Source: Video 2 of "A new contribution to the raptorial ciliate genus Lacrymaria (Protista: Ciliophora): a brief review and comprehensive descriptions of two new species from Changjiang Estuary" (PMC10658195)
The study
The authors collected two Lacrymaria species from brackish tidal flats of Nanhui Wetland, Shanghai, kept them in raw cultures in Petri dishes with rice grains to grow bacteria as food, and studied them by live observation, protargol (silver) staining and SSU rRNA gene sequencing. Lacrymaria are single-celled predators with a small head at the front end, a neck and a trunk.

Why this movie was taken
It is part of the live description of Lacrymaria dragescoi, and is captioned as showing the cell in the predatory state. It is a single-panel, transmitted-light view that looks like bright field, with no fluorescent marker; any colours are not reporters. The cell is wild-type and no treatment is stated. Live cells were viewed at 100 to 1,000 times magnification, but the setting for this movie, the frame interval and a scale bar are not given.

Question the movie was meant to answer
How do the neck, the trunk and the whole cell move and change shape while this ciliate is in the predatory state?

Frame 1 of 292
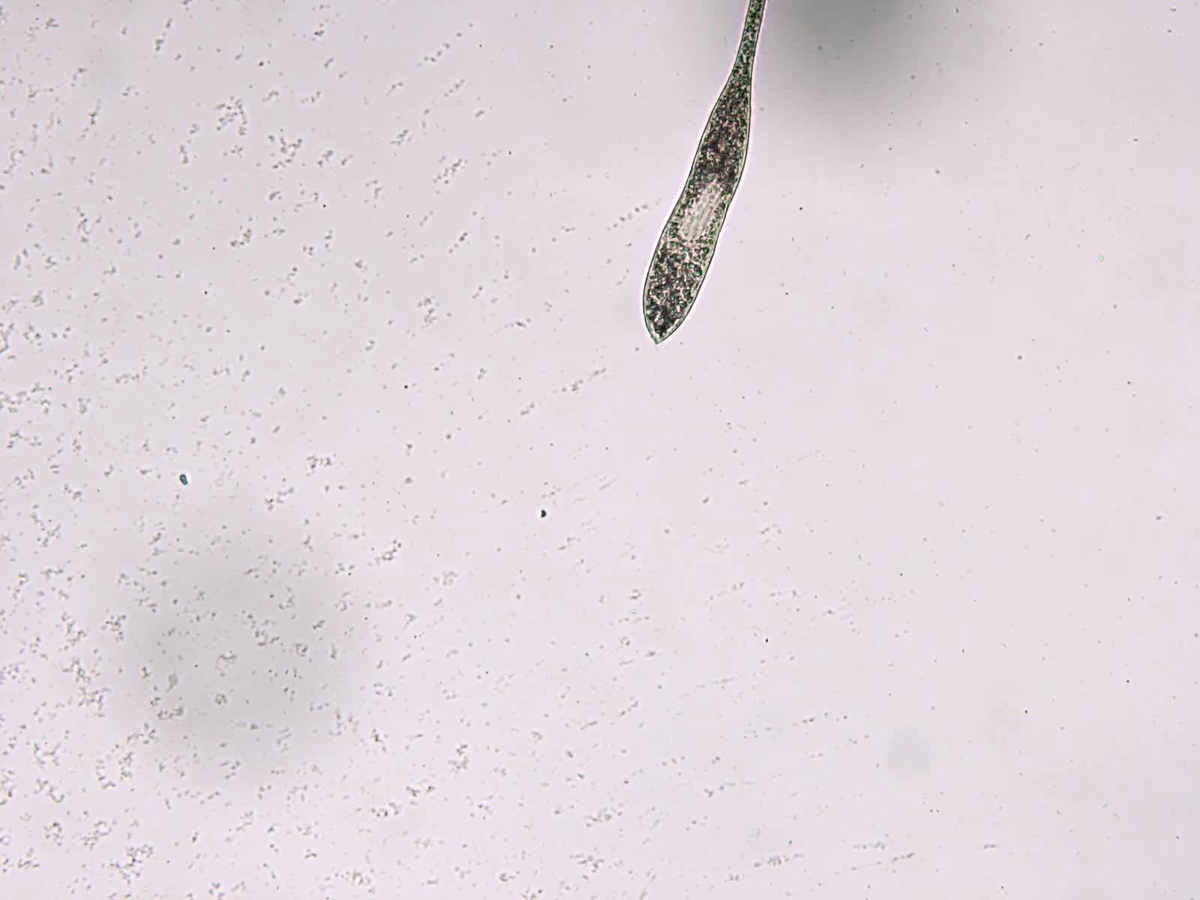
A single Lacrymaria cell appears to be in an extended hunting posture, its spindle-shaped trunk tapering smoothly into a narrow neck that runs out of view, so the head, and any prey contact, cannot be seen. The trunk ends in a blunt point and is packed with dark, refractile granules, probably food vacuoles and storage material from earlier feeding. They leave one pale mid-trunk window, most likely the macronucleus, though a vacuole is possible; faint lengthwise lines across it may be ciliary rows. The small clumps around the cell are probably bacteria and debris, which feed the culture rather than serve as this predator's main prey.

In the related L. olor, beating head cilia help pull the neck out and steer it, while calcium-triggered contractile fibres shorten it. Helical microtubules guide the folding of the membrane, so stored surface can be deployed and packed away again and again. The head carries extrusomes that disable prey on contact. L. dragescoi probably works similarly, but this view cannot show that machinery.

The movie will test how the work is shared: whether the trunk stays as an anchor while the neck searches, or itself shortens, bends and swims. One frame gives posture, not motion.

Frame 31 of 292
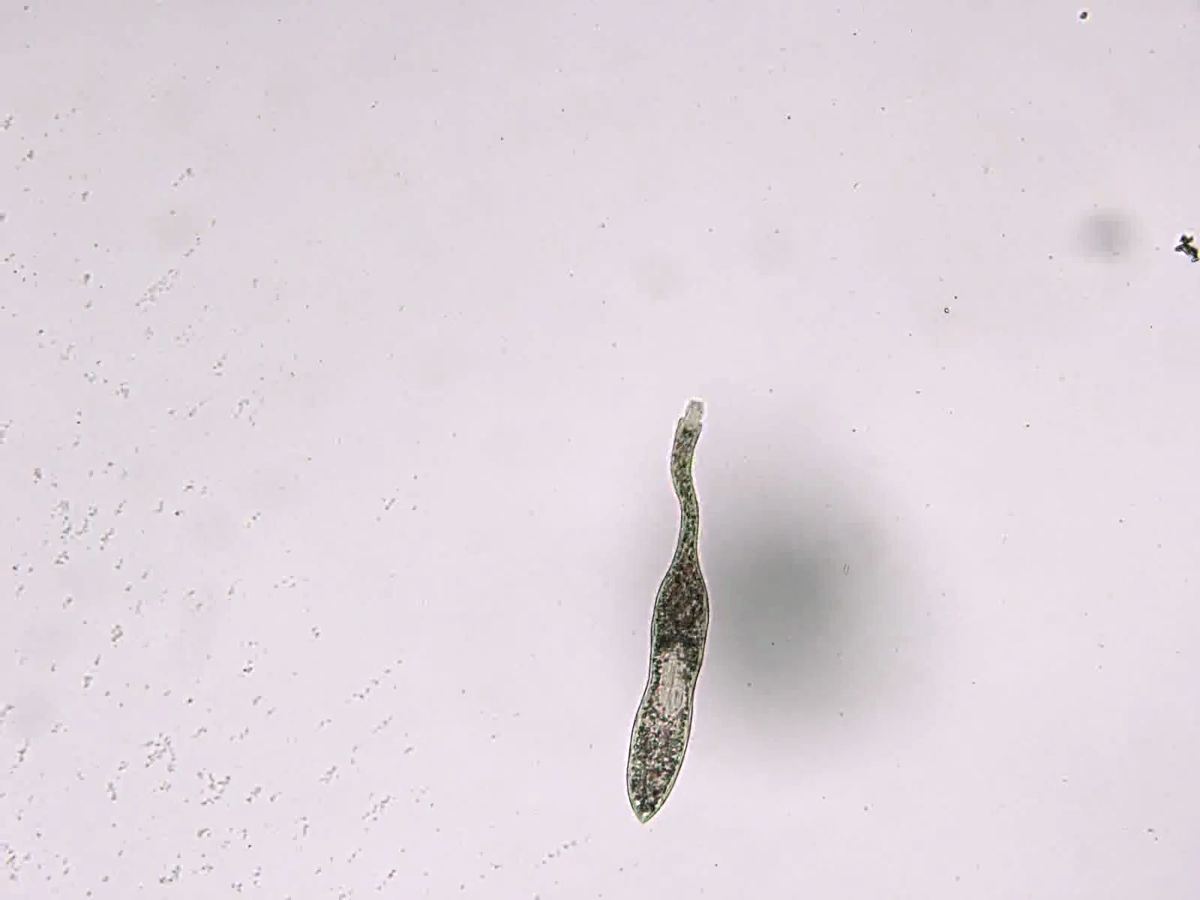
The cell glides head-first as one unit, then abruptly starts to pull in its neck, so the trunk is not acting as a fixed anchor here. Relative to nearby debris, the rear advances by about a third of the cell's full length, most likely driven by trunk cilia too fine to see. After the view is re-centred, the head is visible as a small, clear knob on a granule-filled neck, with a few hair-like cilia swept back along its sides. It touches no prey.

The neck stays straight until the last two frames, when the head jerks back and the neck shortens by roughly a quarter, thickens and bends into a shallow S. The rear stops and begins to slip back, so the trunk is not pushing the neck into its bend. The fringe of cilia vanishes from the sides of the head at the same moment, as expected if the head cilia reverse, and contractile fibres probably help to shorten the neck. The trunk's length barely changes, but its front swells, as expected if cytoplasm is pushed back from the shortening neck. The retraction is partial, so it looks more like a searching adjustment than a full escape contraction.

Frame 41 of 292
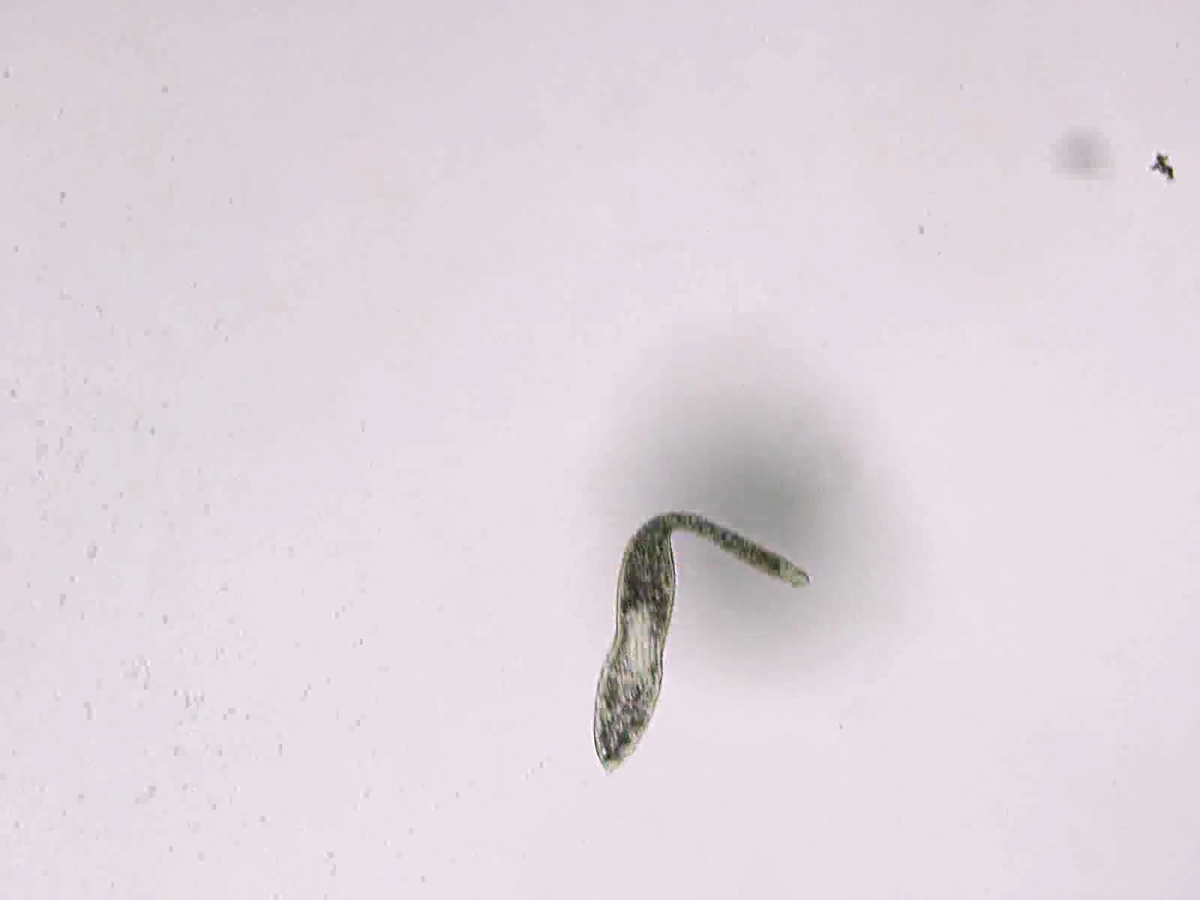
The cell is turning its hunting neck: it backs up, folds the neck, then reaches out in a new direction. Measured against nearby debris, the trunk slides backward by about a sixth of its length while the head moves back faster, compressing the neck into a tight bend. Reversed beating of the head and trunk cilia probably drives the retreat, perhaps with some contraction of the neck, since the neck loses about a fifth of its length.

As the backing stops, the bend settles at the neck base while the outer part straightens. The neck then thins and regains about its starting length, with the head now pointing slightly rearward. Head cilia, beating forward again, probably pull it out. The trunk keeps its length and pale window, so it backs up but the neck makes the turn. No prey contact is visible, which suggests a change of search direction rather than a strike.

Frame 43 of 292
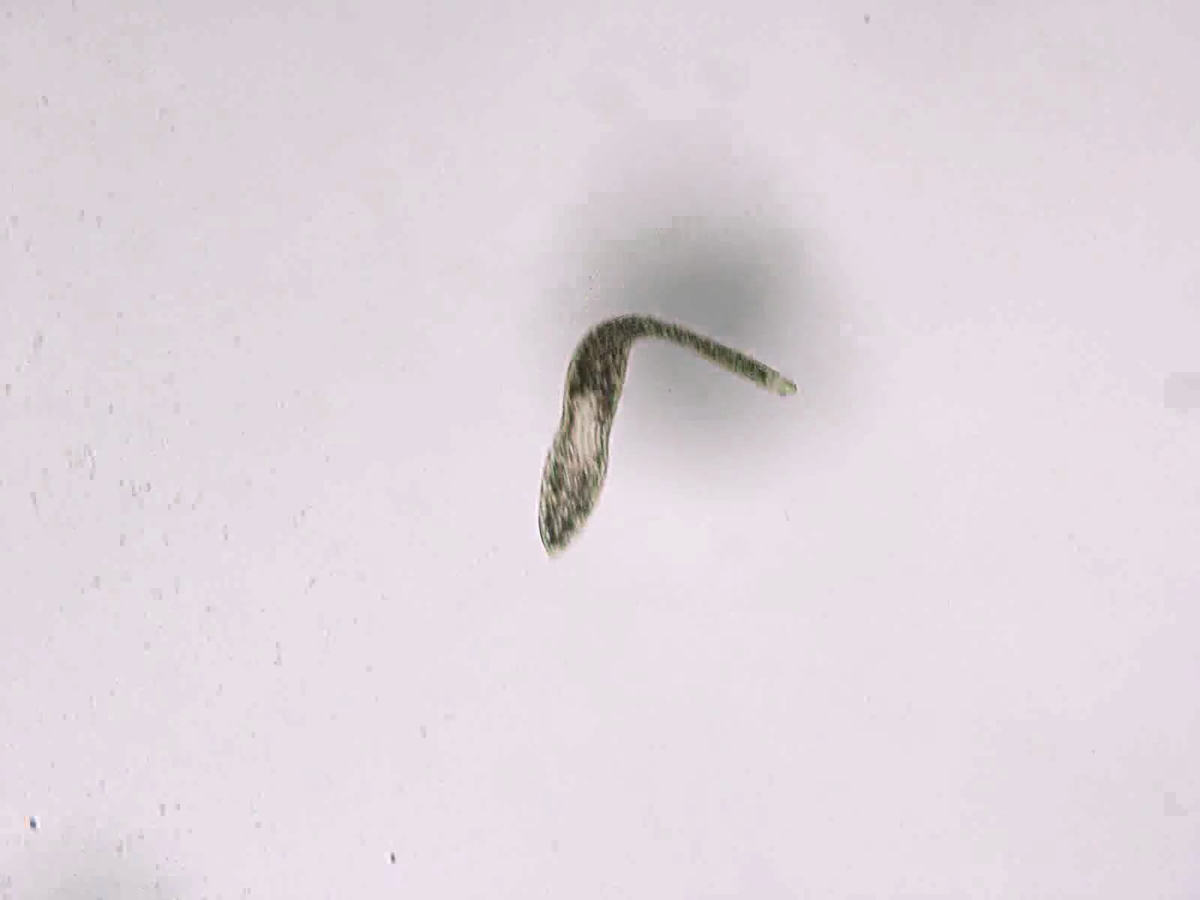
The cell now holds its trunk still and pushes its neck out along the new heading, the opposite division of labour from the backing turn. Relative to nearby debris, the rear end stays put while the head advances steadily, lengthening the part beyond the bend by about a quarter. The neck barely changes direction, so this is reach rather than further turning. The head's cilia are probably pulling the neck out while the trunk resists by adhesion or balanced ciliary beating; neither can be seen.

The front of the trunk leans into the bend and grades more gently into the neck, while the pale window keeps its distance from the rear. Some surface and cytoplasm for the extension may therefore come from the shoulder, rather than from shortening the whole trunk. The slanted granule streaks are partly motion blur, so they do not trace cytoplasmic flow. The head meets no visible prey, which fits continued searching.

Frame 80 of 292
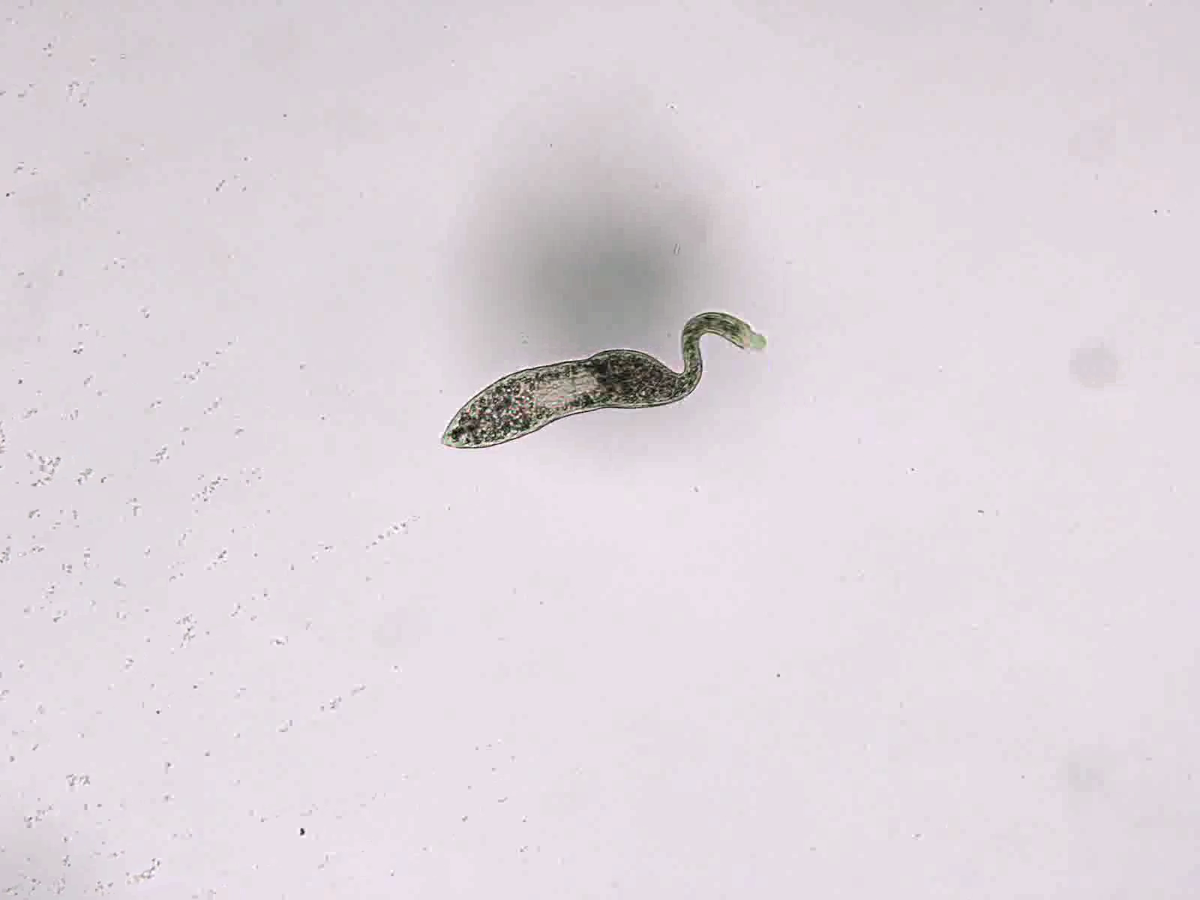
The cell lets its trunk follow the heading its neck chose, then abruptly backs up and folds the neck again. The neck first lengthens by about a fifth, then twitches: within two frames the head jerks back, the neck loses about a fifth of its length and kinks slightly, while the rear holds still. It reopens at once on almost the same course and reaches to about a quarter beyond its starting length. Relative to debris, the rear creeps forward by roughly two-fifths of a trunk length, while the bend passes from the neck base back through the trunk and flattens into a shallow arch. The trunk is therefore flexible and follows the head's lead. Fine cilia lie swept back along the head during these reaches, so head cilia probably pull while trunk cilia push.

In the last few frames, the neck loses about a third of its length, thickens and buckles into a hook, while the rear slides back about an eighth of a trunk length. The head retreats much farther, so backing alone cannot explain the fold. Contractile fibres probably shorten the neck as cilia reverse. No prey is visible, and this second backing fold suggests a repeated reach, follow and reset search, though an unseen stimulus could trigger it.

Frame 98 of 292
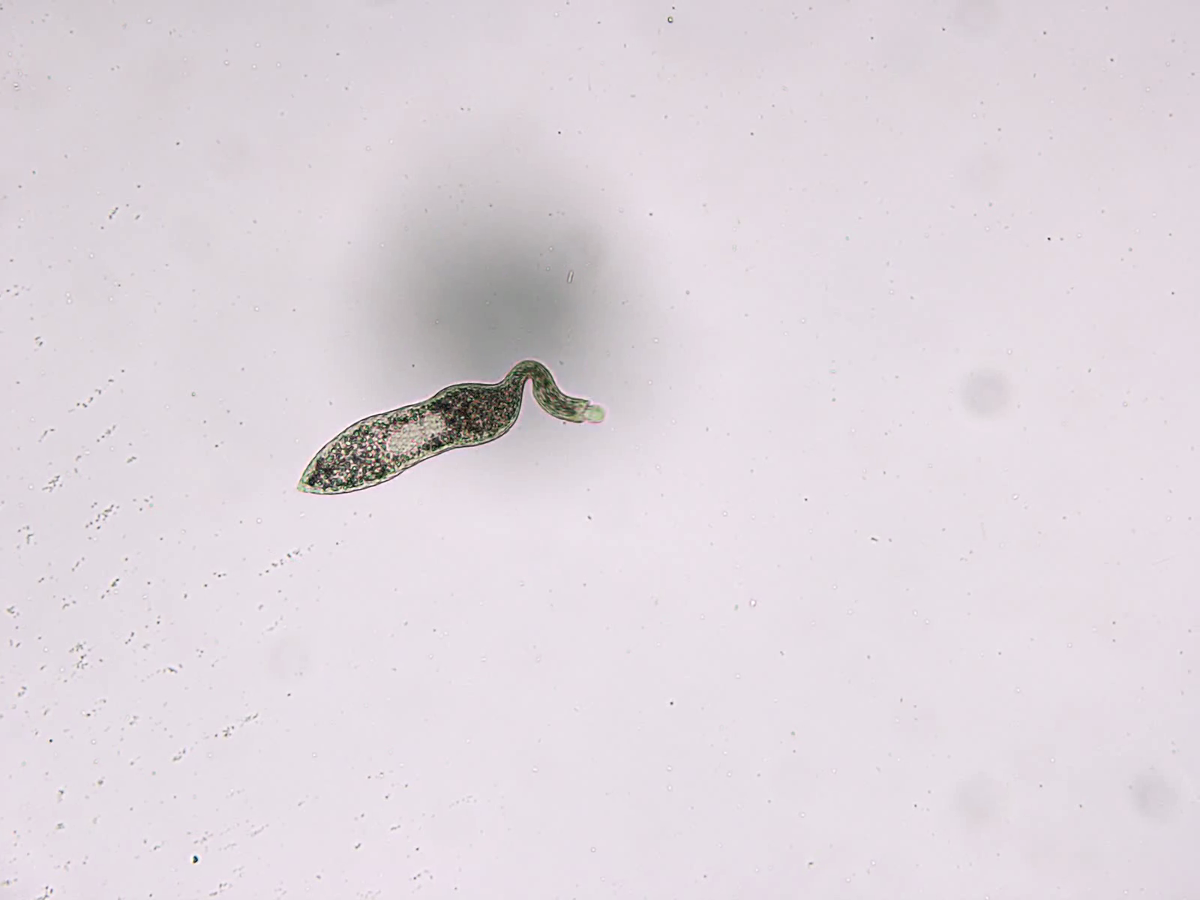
The cell completes another fold, reach and reset cycle, with the second fold preparing a new search direction. At first the rear barely moves relative to debris while the hooked neck swings until the head points back over the trunk. The neck then straightens beyond its base and ends about a third longer than when it was hooked, with only slight forward creep of the rear. Forward-beating head cilia probably pull it out, while the bending shoulder feeds smoothly into it.

After a brief stall, the cell reverses: the rear slides back about a fifth of a trunk length and the neck loses around a third to a half of its length. The shoulder straightens and rounds up while the neck folds, swinging the head to the trunk's other side. This shape exchange strengthens the idea that the shoulder lends cytoplasm and surface to the neck. Ciliary reversal plus contractile-fibre shortening probably powers the retreat. No prey contact is visible, so repeated resets likely broaden the search, although an unseen stimulus remains possible.

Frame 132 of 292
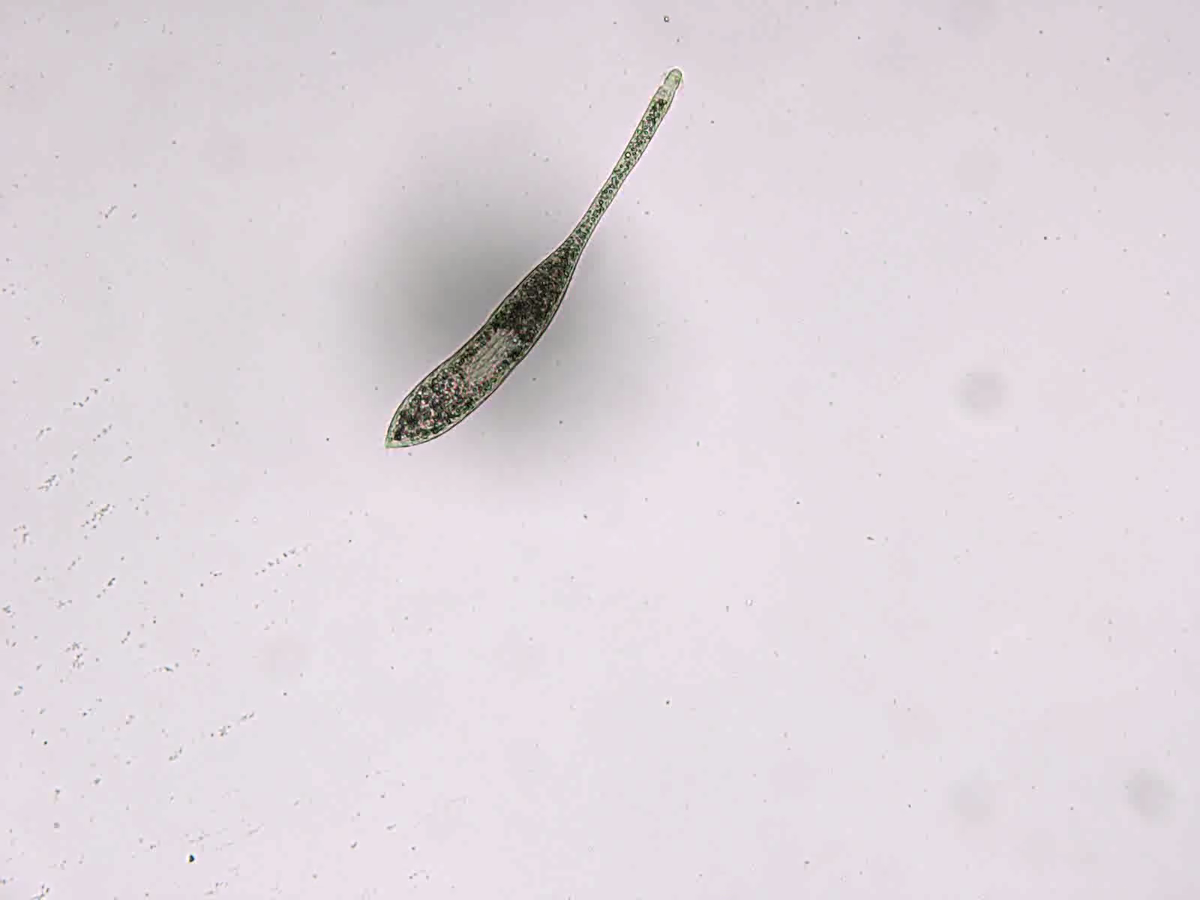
The cell finishes its reset and launches a new search, with the neck choosing the heading before the trunk joins in. At first the trunk slips back only slightly while the short neck curls into an S and swings the head across again. The head's direction while folded was therefore a passing posture, not the next search heading.

The neck then uncurls and lengthens fastest while the rear has barely begun to advance, with fine cilia swept back along the sides of the head, fitting pull from forward-beating head cilia. Later the rear advances about two-fifths of a trunk length relative to debris, as the trunk swings into line and its bend nearly disappears. Trunk cilia probably add thrust here.

The neck ends roughly twice as long as when folded, and thinner, and the rounded shoulder becomes a smooth taper, again consistent with stored surface and cytoplasm feeding the neck. The pale window narrows and its lengthwise lines stand out, perhaps because the trunk slims or rolls. The head meets no visible prey.

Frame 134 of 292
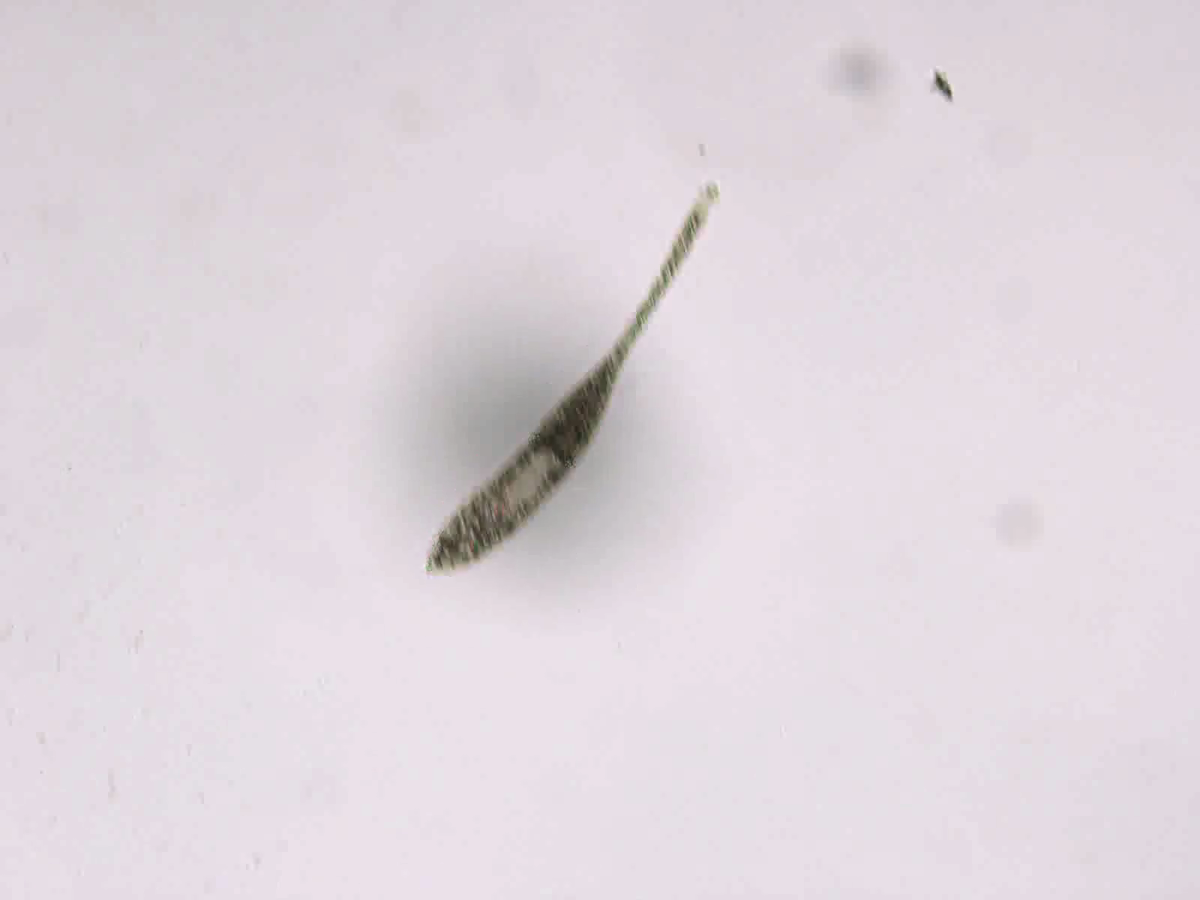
The cell holds its extended search posture and probably keeps creeping along the heading its neck chose, although nearly all its apparent displacement comes from re-centring the view. Relative to debris, the rear advances only a few hundredths of a trunk length and the head perhaps slightly more, closing about a third of the small gap to a speck ahead. The neck stays straight and thin, keeping its length within measurement error, and the trunk keeps its gentle curve. The fast reach has therefore given way to a brief glide, with head and trunk cilia probably beating forward together.

The head neither swerves nor retracts as it nears the speck, and it touches nothing, so there is no sign of a strike. A larger dark particle comes into view farther ahead, but it cannot be identified as prey. Motion blur hides the lengthwise lines in the pale window, so their loss says nothing about trunk rolling or slimming.

